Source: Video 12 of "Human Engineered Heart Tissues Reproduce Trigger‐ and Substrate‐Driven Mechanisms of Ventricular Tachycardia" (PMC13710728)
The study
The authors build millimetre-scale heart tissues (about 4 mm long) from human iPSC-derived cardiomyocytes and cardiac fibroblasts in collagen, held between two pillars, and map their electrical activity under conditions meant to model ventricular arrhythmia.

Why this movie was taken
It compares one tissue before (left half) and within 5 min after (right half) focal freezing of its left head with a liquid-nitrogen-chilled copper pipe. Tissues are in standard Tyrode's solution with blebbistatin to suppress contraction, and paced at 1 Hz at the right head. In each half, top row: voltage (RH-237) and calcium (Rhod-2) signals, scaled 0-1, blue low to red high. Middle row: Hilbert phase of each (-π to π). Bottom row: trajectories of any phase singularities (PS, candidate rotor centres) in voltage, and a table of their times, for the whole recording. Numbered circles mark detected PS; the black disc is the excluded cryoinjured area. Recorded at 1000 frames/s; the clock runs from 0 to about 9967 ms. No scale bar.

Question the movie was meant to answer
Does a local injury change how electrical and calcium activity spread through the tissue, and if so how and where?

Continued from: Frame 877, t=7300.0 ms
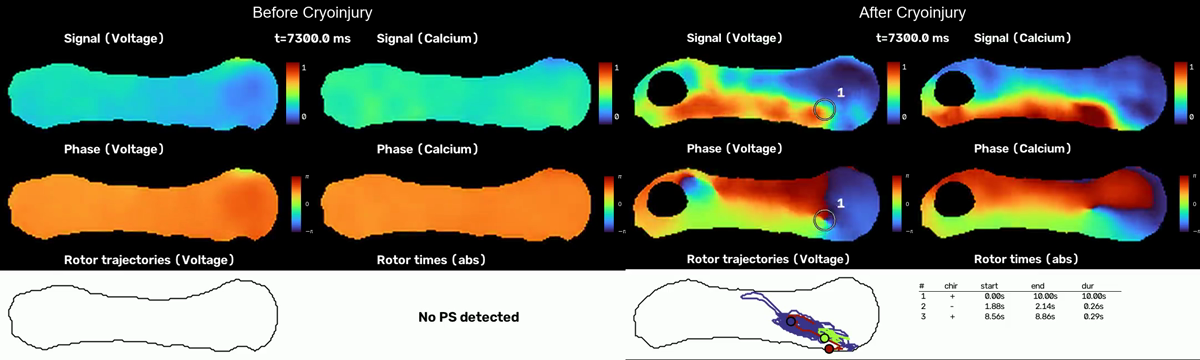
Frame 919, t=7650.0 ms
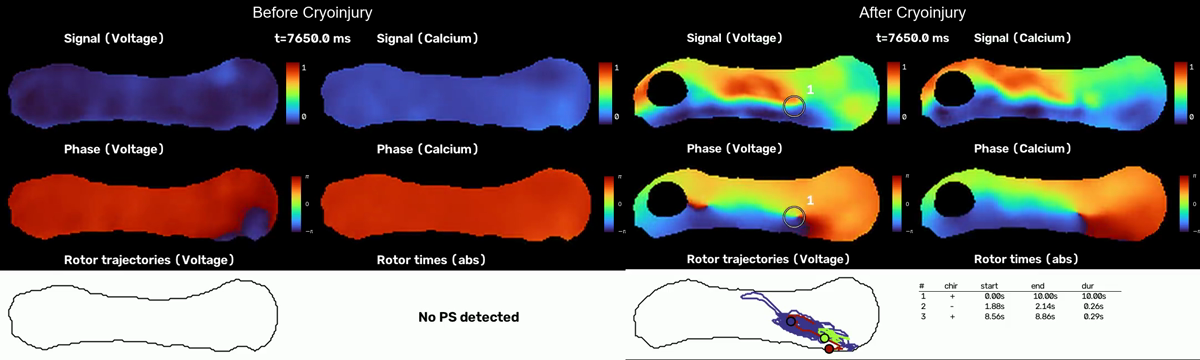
After injury, the re-entrant wave finishes its return through the paced head and begins the next shaft crossing. Depolarisation enters that head's opposite-side rim by 7367 ms, sweeps its outer margin by 7417 ms and runs along the first long side to the injured head by 7533 ms. It then turns inward, leaving mid-shaft depolarised at 7650 ms while the paced head repolarises and cells along the opposite edge have recovered, probably ready for re-excitation. Calcium follows, pivoting near singularity 1 as both shift toward mid-shaft.

Beside the frozen area, voltage phase smooths by 7367 ms but breaks again at 7600-7650 ms, again without a marker. Calcium phase there stays smooth, and calcium is more continuous than at 6650 ms, two turns earlier. This weakens calcium alternans at the border; variable conduction or weak voltage signal now seems likelier.

Before injury, the paced head recovers first, supporting recovery in activation order. The tissue then rests; the late voltage-phase patch accompanies no clear upstroke.

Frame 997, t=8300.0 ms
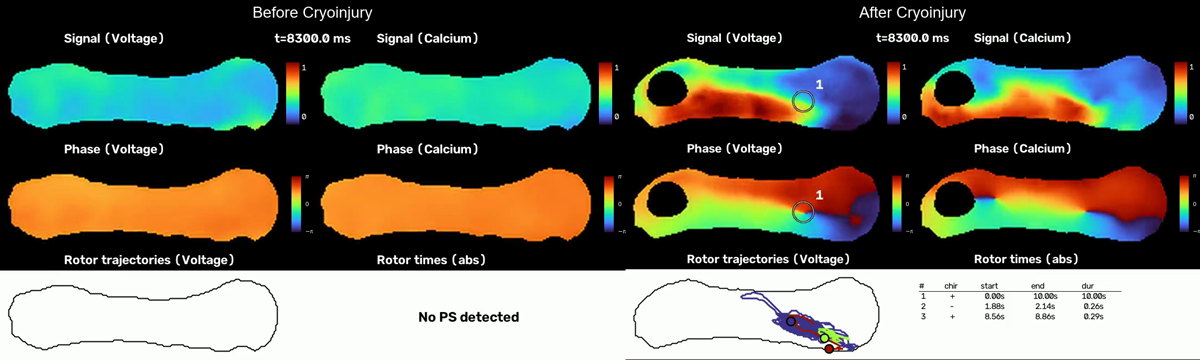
After injury, the re-entrant wave makes slightly more than one turn, at about 520 ms. Depolarisation fills the opposite long side by 7767 ms, sweeps the paced head's rim by 7967 ms, and runs along the first long side by 8083 ms. It is back on the opposite side of the shaft at 8300 ms, at an earlier stage than at 7300 ms, so two turns still take longer than 1000 ms. The paced head has repolarised, so it should be able to accept the returning wave. Singularity 1 moves toward the paced head, back into the shaft, then partly returns.

Beside the frozen area, the mismatch reverses: voltage phase is smooth at 8200-8300 ms while calcium phase forms a pivot there. At 7300 ms voltage broke and calcium did not. Voltage and calcium are thus disturbed independently at this border, perhaps through impaired calcium handling or weak signal, and without a fixed two-turn pattern.

Before injury, the next beat is ordinary: the paced head and shaft lead at 7967 ms, the far head is most depolarised at 8083 ms, and the paced head again recovers ahead of it.

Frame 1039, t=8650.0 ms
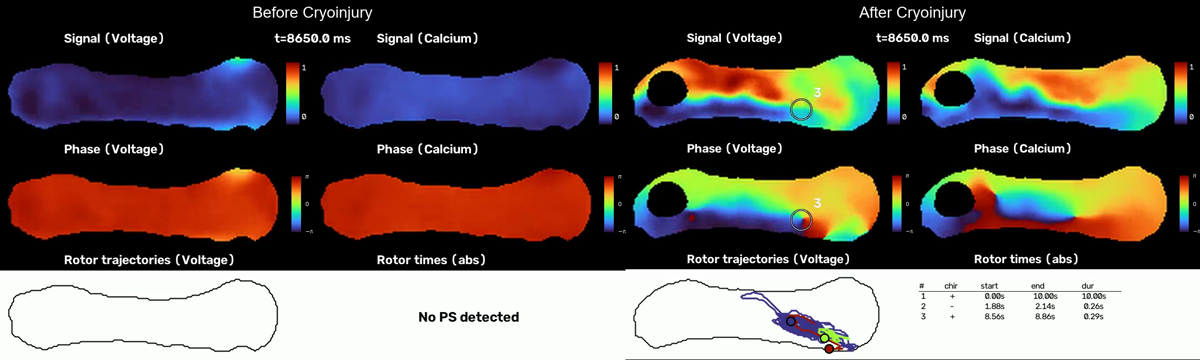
After injury, a single re-entrant wave keeps turning, although its main pivot changes number. Depolarisation enters the paced head from the opposite long side by 8367 ms, sweeps its outer rim by 8467 ms and runs along the first long side by 8533 ms. By 8600 ms it surrounds the outer side of the frozen area.

Around 8533 ms a small extra phase break forms at the paced head's edge. At 8567 ms label 3 marks this break while label 1 still marks the shaft pivot. By 8600 ms the edge break carries label 1 and the shaft pivot is unmarked, and from 8633 ms the pivot is labelled 3. The labels have therefore swapped: singularity 3 becomes the established rotor renumbered, and label 1 does not follow one core for all 10 s. The edge break could be local wavebreak or weak signal.

Beside the injury, voltage phase breaks at 8600 ms and largely smooths by 8650 ms, when calcium phase breaks there; on this turn the disturbances follow each other.

Before injury, the cardiomyocytes recover and rest; the paced-edge voltage signal does not spread.

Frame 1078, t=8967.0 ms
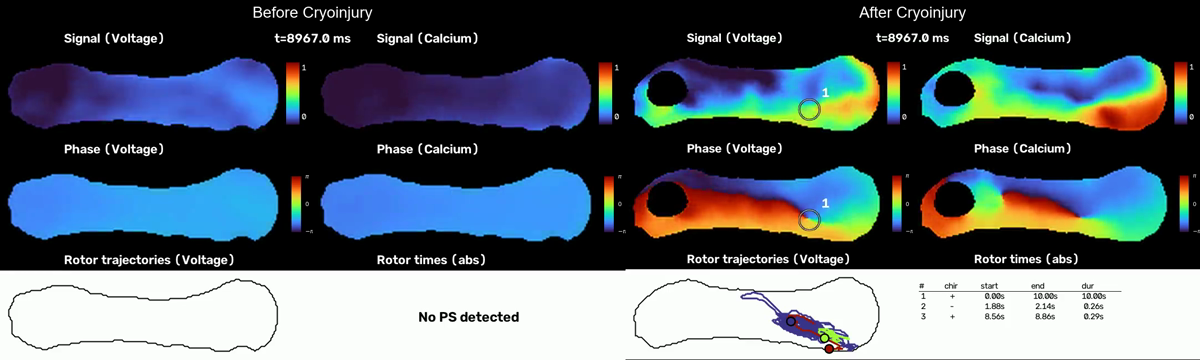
After injury, the re-entrant wave completes its turn around one main pivot. Cells along the opposite long side are strongly depolarised by 8817 ms, and the paced head's rim follows by 8967 ms, about 517 ms after its last sweep. That head is still largely low at 8917 ms. Its rim now fires more than 100 ms later in the pacing cycle than it did in the first five seconds, because each recent turn has exceeded 500 ms. A stimulus could now help excite it, though the wave also reached it between expected stimuli half a cycle earlier.

Labels 3 and 1 mark the shaft pivot and the edge break together at 8767 ms. By 8867 ms the main pivot, barely moved, carries label 1 and the edge break is fading, supporting renumbering over a lasting second rotor.

Beside the frozen area, calcium phase stays broken while voltage phase smooths, again suggesting impaired calcium handling or weak signal.

Before injury, the cardiomyocytes rest, then the next beat rises from the paced head at 8967 ms, with calcium barely begun.

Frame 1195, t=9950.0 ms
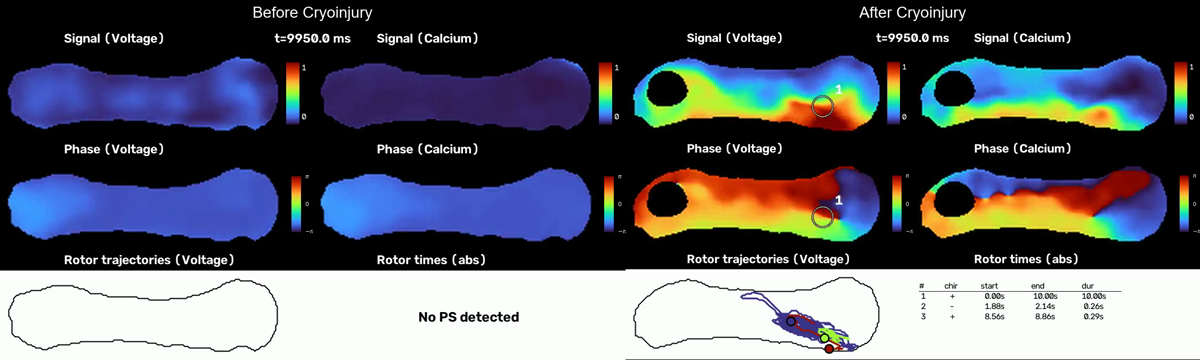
After injury, the re-entrant wave keeps circling. From the paced head, excitation runs along the first long side by 9133 ms, reaches the injured head and the opposite side beside it by 9300 ms, and is returning to the paced head at 9467 ms. The next turn follows the same route at about 515-550 ms, depending on place. The paced head is still partly depolarised at 9783 ms, and most of it is low at 9950 ms as the wave re-enters from the opposite side. This is a gradual slowing rather than a sudden slip: turns were close to 500 ms in the first five seconds and have been longer since. Recovery or path length has probably changed, and a fixed link to 1 Hz stimuli is unlikely. Phase is less reliable near the recording's end.

Singularity 1 keeps shuttling between mid-shaft and paced head. Calcium phase breaks beside the frozen area at 9300 ms and again, more weakly, from about 9733 ms.

Before injury, the cardiomyocytes complete one uniform beat and reach calcium baseline by 9950 ms.

Across the recording, injury is thus associated with sustained re-entry around a mobile core away from the frozen area, but its initiation was not recorded.

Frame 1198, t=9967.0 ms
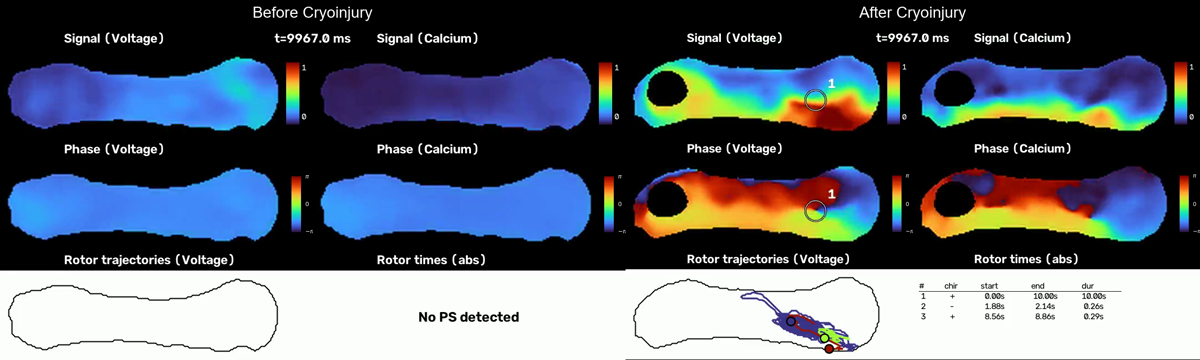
Before injury, the cardiomyocytes begin another paced beat, the same stage seen at 1967, 3967 and 4967 ms, so the tissue still follows 1 Hz pacing at the end of the recording. In 17 ms voltage rises most in the paced head and less along the shaft, while the far head stays near rest. Calcium has barely started to rise. Phase now shifts almost evenly along the tissue instead of grading from the paced end, probably because the Hilbert phase is unreliable at the recording's edge.

After injury, the re-entrant wave barely advances. Cells along the opposite long side remain strongly depolarised beside singularity 1, which shifts slightly, while most of the paced head stays low with no comparable new upstroke. If a stimulus arrives at the same clock time, it has not visibly captured that head, further weakening entrainment by pacing, though 17 ms is short. Calcium phase breaks into patches along the shaft without matching calcium changes, so these are not convincing new wavebreaks.

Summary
Human iPSC-derived cardiomyocytes conduct action potentials between neighbours, and each depolarisation triggers calcium release; cells must recover before they can fire again. Before injury, every 1 Hz stimulus produces one beat. Voltage rises first in the paced head and shaft, almost together (1967, 4967 and 9967 ms), and the far head's centre fires about 30 ms later; calcium follows. The tissue then recovers almost together and rests, leaving little chance for re-entry; the kymograph shows this regular rhythm throughout.

Within 5 min after injury, excitation is already circling at 0 ms. It runs along one long side, crosses the shaft and injured head, and returns along the opposite side through the paced head. Turns average about 500 ms until 5.3 s and about 520 ms afterwards. The tissue never rests as a whole. Calcium follows the same circuit with a lag. The main core shuttles between mid-shaft and the paced head; brief extra markers at 1.88-2.14 s and swapped labels at 8.56-8.86 s do not show a lasting second rotor. A jump in both signals at 5400-5433 ms is probably movement or noise.

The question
The movie answers how and where clearly for this tissue, but cause only partly. One beat per stimulus becomes sustained re-entry in voltage and calcium, at about twice the paced rate. Compare the resting tissue before injury with the circling wave after it at 2950 and 7650 ms, and the opposite long sides excited at 4967 and 9967 ms. The wave is also slow: along the first long side it takes about 85 ms over a stretch that fired within about 13 ms before injury, and roughly 200 ms to cross the shaft. The main pivot lies in the shaft and paced-side half, not at the frozen area, where disturbances are intermittent. The companion movies show two more tissues with long-lived singularities after freezing and none before. Still, initiation was not recorded here and there is no sham control. Pacing may have shaped the early near-500 ms rhythm, but the later slip argues against steady entrainment. Separate 0-1 scaling also prevents comparing signal strength before and after.

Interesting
1. The rotor core wanders away from the injury. Injury may start or permit re-entry that then turns around refractory cells, or fibroblast-rich regions may guide it. Its mobility is well supported; the mechanism is a guess. Record from the moment of freezing, map recovery times and stain cardiomyocytes, fibroblasts and connexin-43.

2. Voltage and calcium phase break separately beside the frozen area (voltage at 7650 ms, calcium at 8300 ms). Border cells may conduct poorly and handle calcium abnormally. Mid-shaft calcium also tends to alternate between larger and smaller peaks, most clearly in the first seven seconds (about 0.95 then 0.66 near 5.1 and 5.7 s). Confidence is low to moderate, because weak signal can scramble phase and pacing could impose a two-turn rhythm. Compare raw traces with a live/dead stain, add microelectrode recordings, and stop pacing during re-entry.

3. Before injury, the far head already conducts slowly: shaft and paced head fire within a few milliseconds, but excitation takes about 30 ms to converge on the far head's centre, and its edges fire about 13 ms before its midline on every complete beat. Aligned or denser edge cells may conduct faster, and the later circuit also uses the long sides. Timing is fairly certain, its cause and link to re-entry are not; wide direct capture by the stimulus could make the paced half look fast. Map conduction speed against cell alignment, pace from the other head, and alter tissue width.

